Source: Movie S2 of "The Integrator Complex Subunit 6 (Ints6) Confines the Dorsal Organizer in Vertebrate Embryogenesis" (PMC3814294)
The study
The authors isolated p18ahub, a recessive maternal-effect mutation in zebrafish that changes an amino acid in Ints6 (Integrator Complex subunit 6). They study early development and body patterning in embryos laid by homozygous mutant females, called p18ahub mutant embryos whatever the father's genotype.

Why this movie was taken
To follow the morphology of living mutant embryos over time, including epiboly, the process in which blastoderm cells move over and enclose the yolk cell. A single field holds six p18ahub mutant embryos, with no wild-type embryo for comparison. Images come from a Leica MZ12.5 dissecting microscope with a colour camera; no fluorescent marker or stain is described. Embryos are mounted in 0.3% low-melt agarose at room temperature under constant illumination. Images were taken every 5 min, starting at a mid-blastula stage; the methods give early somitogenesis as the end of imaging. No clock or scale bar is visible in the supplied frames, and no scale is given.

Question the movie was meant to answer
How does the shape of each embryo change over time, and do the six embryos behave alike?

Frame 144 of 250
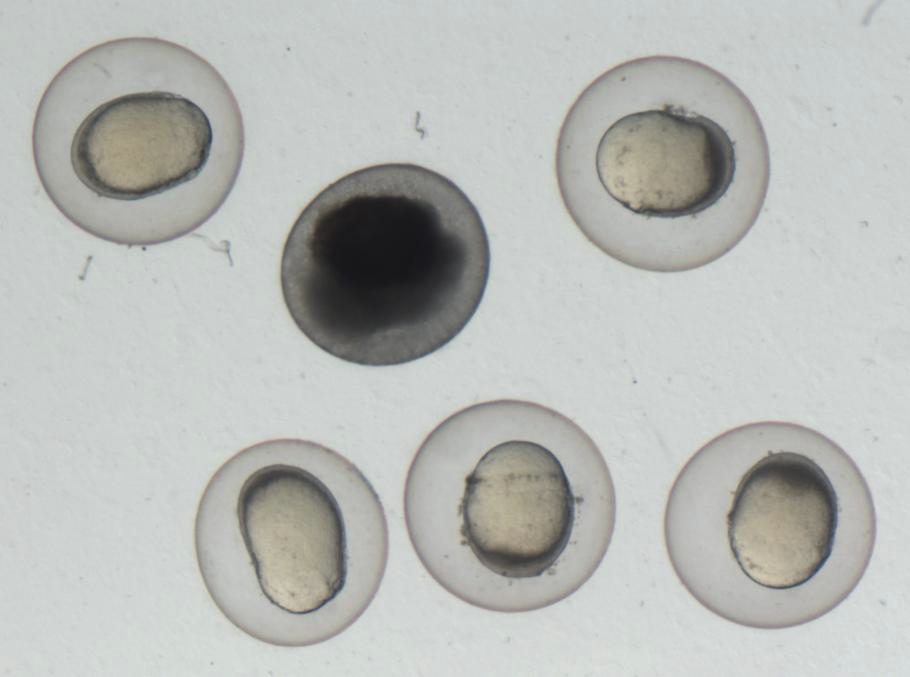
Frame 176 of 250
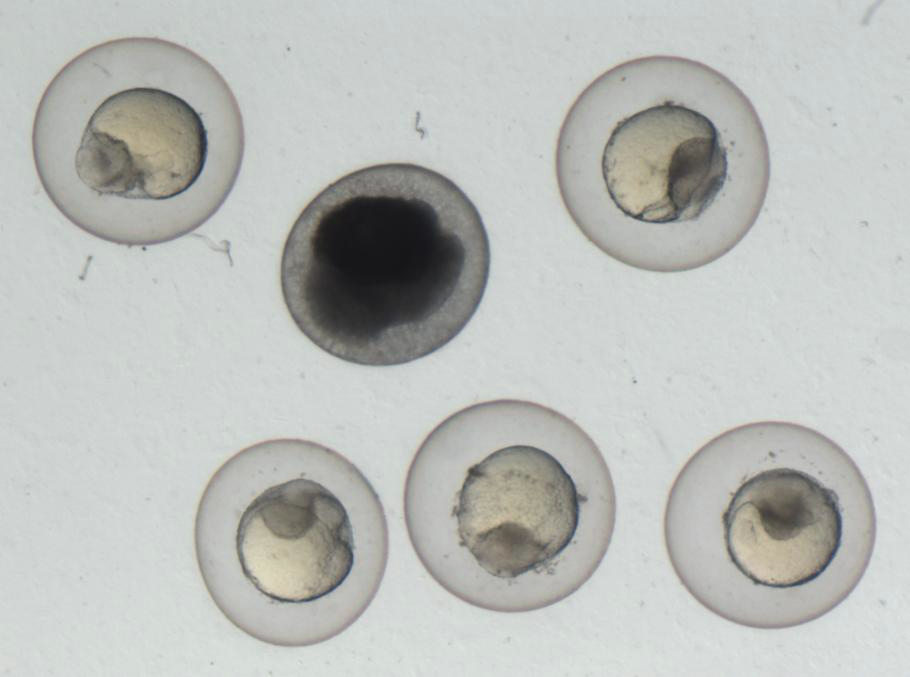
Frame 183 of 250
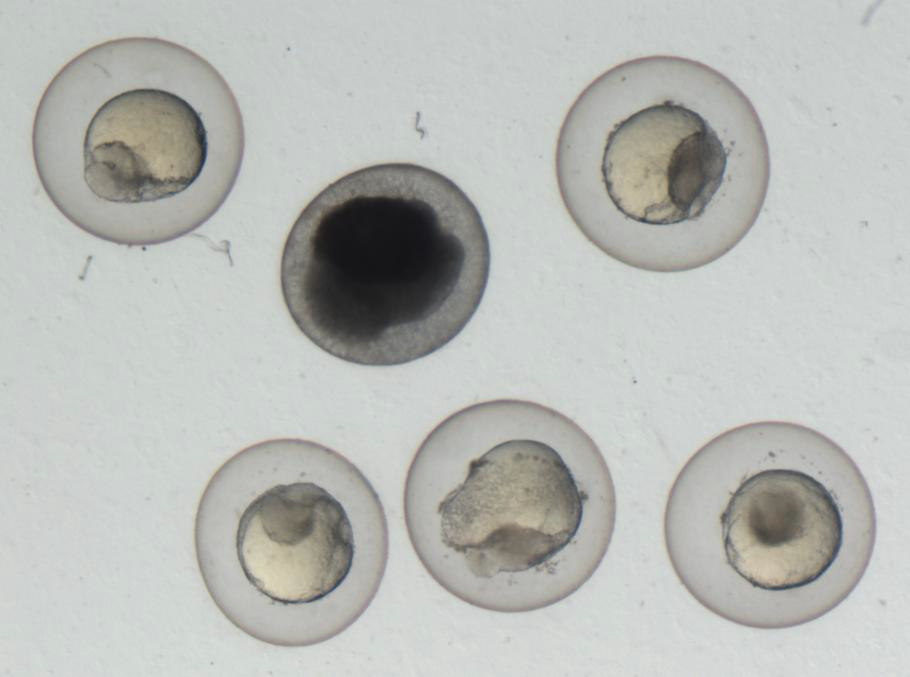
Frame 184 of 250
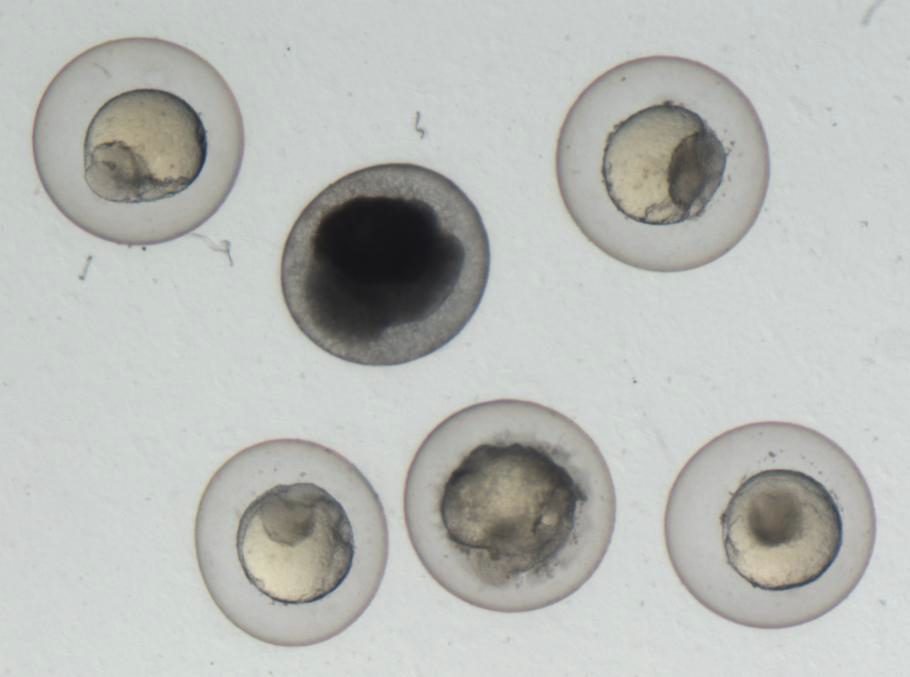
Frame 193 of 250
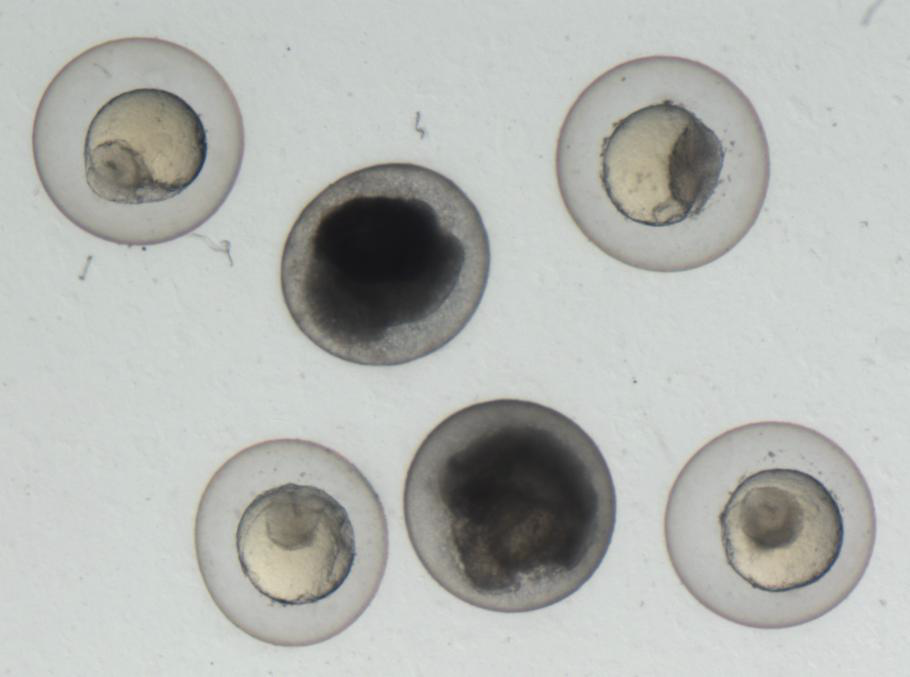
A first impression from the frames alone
The constriction forms well behind the leading clump line and travels animalward, leaving that line in place. In the raggedest embryo the clump line sits about three quarters of the way to the vegetal pole. A one-sided notch then appears on the flank between the clumps and the animal pole (frame 150). By frame 157 a curved line crosses the yolk at that level, and it moves toward the animal pole through frames 164-171 while the clumps barely move. Two other embryos also show a curved line around the waist at about frame 157. Premature marginal constriction, as proposed for betty boop, would predict a band at the leading margin closing vegetally. Here the narrowing may lie at a lagging deep-cell margin or a second contractile zone, and it slides off over the animal side instead of bursting the yolk. The position and movement are seen; the identity of the line is inferred.

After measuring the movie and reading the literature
Inner tissue peels back behind a stationary edge
In zebrafish embryos from ints6-mutant mothers, tissue behind the front edge pinches the yolk and slides back toward its starting pole while surface clumps near the edge stay or keep advancing (tracked clearly in 2 of 5 embryos); the source paper already reports that an inner layer retracts in this movie.

Untested first: this is bright-field film, so which layers move, and what pulls them, cannot be shown here.

Late in epiboly, all five embryos still alive pinch the yolk and gather their tissue back at the animal pole. In the raggedest, a row of dark clumps advances to about 78% coverage and stops near frame 150. A notch appears about 20% of the axis behind it, and an arc becomes visible at that level and moves animalward at about 2.5 pixels per frame until frame 165 while the clumps shift only a few pixels. The field does not drift.

A systematic speck count with a yolk mask tested this in all five. In the ragged embryo all seven specks nearest the vegetal edge were still or moved vegetally, while five farther back moved animalward by 12-24 pixels. In the bottom-right embryo six stayed within -2 to +14 pixels while eight retreated by 10-24. The top-right fits but kept only four specks; the bottom-left and top-left lost too many to judge. Opposite motion is therefore well measured in two of five.

Several results limit the reading. Direction sorts mostly by latitude, so a single sheet tearing behind a marginal collar remains possible. A retreating speck lies only about 11% of the axis behind the clumps, so the edge may have started nearer the margin than the arc first appears. The ragged embryo does lyse, at frames 183-184. Movie S1 shows film-bridged constrictions in two of three surviving mutants but no clear animalward slide; one band drifts the other way. No such band was noticed in its three wild types.

The best reading is still an inner layer retracting under an outer one, because a pale film spans the notch from outside in two embryos and yolk brightens behind the arc. Radial hyperconvergence could supply ring tension, as inference. A betty boop-like marginal ring fits poorly because the clumps are left behind.

The source paper already reports that in this movie the hypoblast rapidly retracts and the embryo lyses or its tissue dives into the animal pole. Related yolk constriction is known in severe dorsalized mutants and layer uncoupling after cofilin 1 or E-cadherin loss. What remains new is detail: where the pinch is first seen and that the clump line stays or advances. The likeness of the clump row to the ectopic forerunner clusters in Fig 5L is a lead only. The observation is real but refines a published sentence.

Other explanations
(1) One sheet tears behind a marginal collar; collar stays with the clumps, the rest recoils: about 15%. For: in a check direction mostly sorts by latitude (vegetal below 33-38%, animalward above). Against: bridging film, and brightening just behind the clumps.
(2) A second contractile band in the yolk syncytial layer or cortex: about 10%. For: sharp pinch. Against: no marker; specks retreat with it. Not excluded.
(3) Premature contraction at the margin, as in betty boop: about 3%. Against: clumps neither close nor follow the ring; notch about 20% of the axis behind.
(4) Passive fold seen through the yolk: about 2%. Against: specks move with the arc and tissue ends as a collapsed mass.
Separately, as a caveat on the landmark: the clumps may be extruded or dying cells stuck to the surface, not the tissue margin. They rode epiboly as a spaced row (about 30 px, f110-150), so they mark a moving surface, but whether that is the enveloping-layer edge is untested. As trigger, general ill health or room-temperature/agarose conditions (about 10-15%): smooth embryos do it too; Movie S2 has no wild type, S1 wild types do not.

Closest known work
Nearest: PMC3814294 (source, opened). Same embryos, same retraction, layer named hypoblast; left as new is only detail: stationary or advancing clumps, the roughly 20% gap where the pinch is first seen, and tracked opposite motion in 2 of 5 embryos.
PMC2652113 (betty boop/MAPKAPK2, passages opened): constriction at the leading edge at 50% epiboly, bursting the yolk; differs in site, time and outcome.
PMC3907431 (killifish BMP inhibition, passages opened): states that expanded anterior somites constrict and burst the yolk in swirl and somitabun zebrafish; same kind of constriction, no slide in the passages read.
PMC3008747 (cofilin 1 knockdown, passages opened): outer layer runs ahead of detached deep cells, also reported for E-cadherin loss; lag, with no rapid retraction in the passages read.
PMC2783034 (only the abstract passage): blastoderm apparently disconnected from yolk nuclei.
PMC10912589 and PMC2853574 (passages opened): other epiboly delays.

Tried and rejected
Gradient tracking of the arc locked onto the static animal cap before f160, so speed is from kymographs. Kymographs for top-right and top-left missed the embryo. A check included static chorion texture; repeated with a yolk mask, which lost most specks in bottom-left (20 of 25), top-left (11 of 14) and top-right (6 of 10). My earlier claim that the tracks by themselves require two layers was too strong and is withdrawn. Drift and repeated frames excluded. The reader's 'instead of bursting the yolk' fails for the ragged embryo, which lyses at f183-184. Nine literature searches found no closer report.

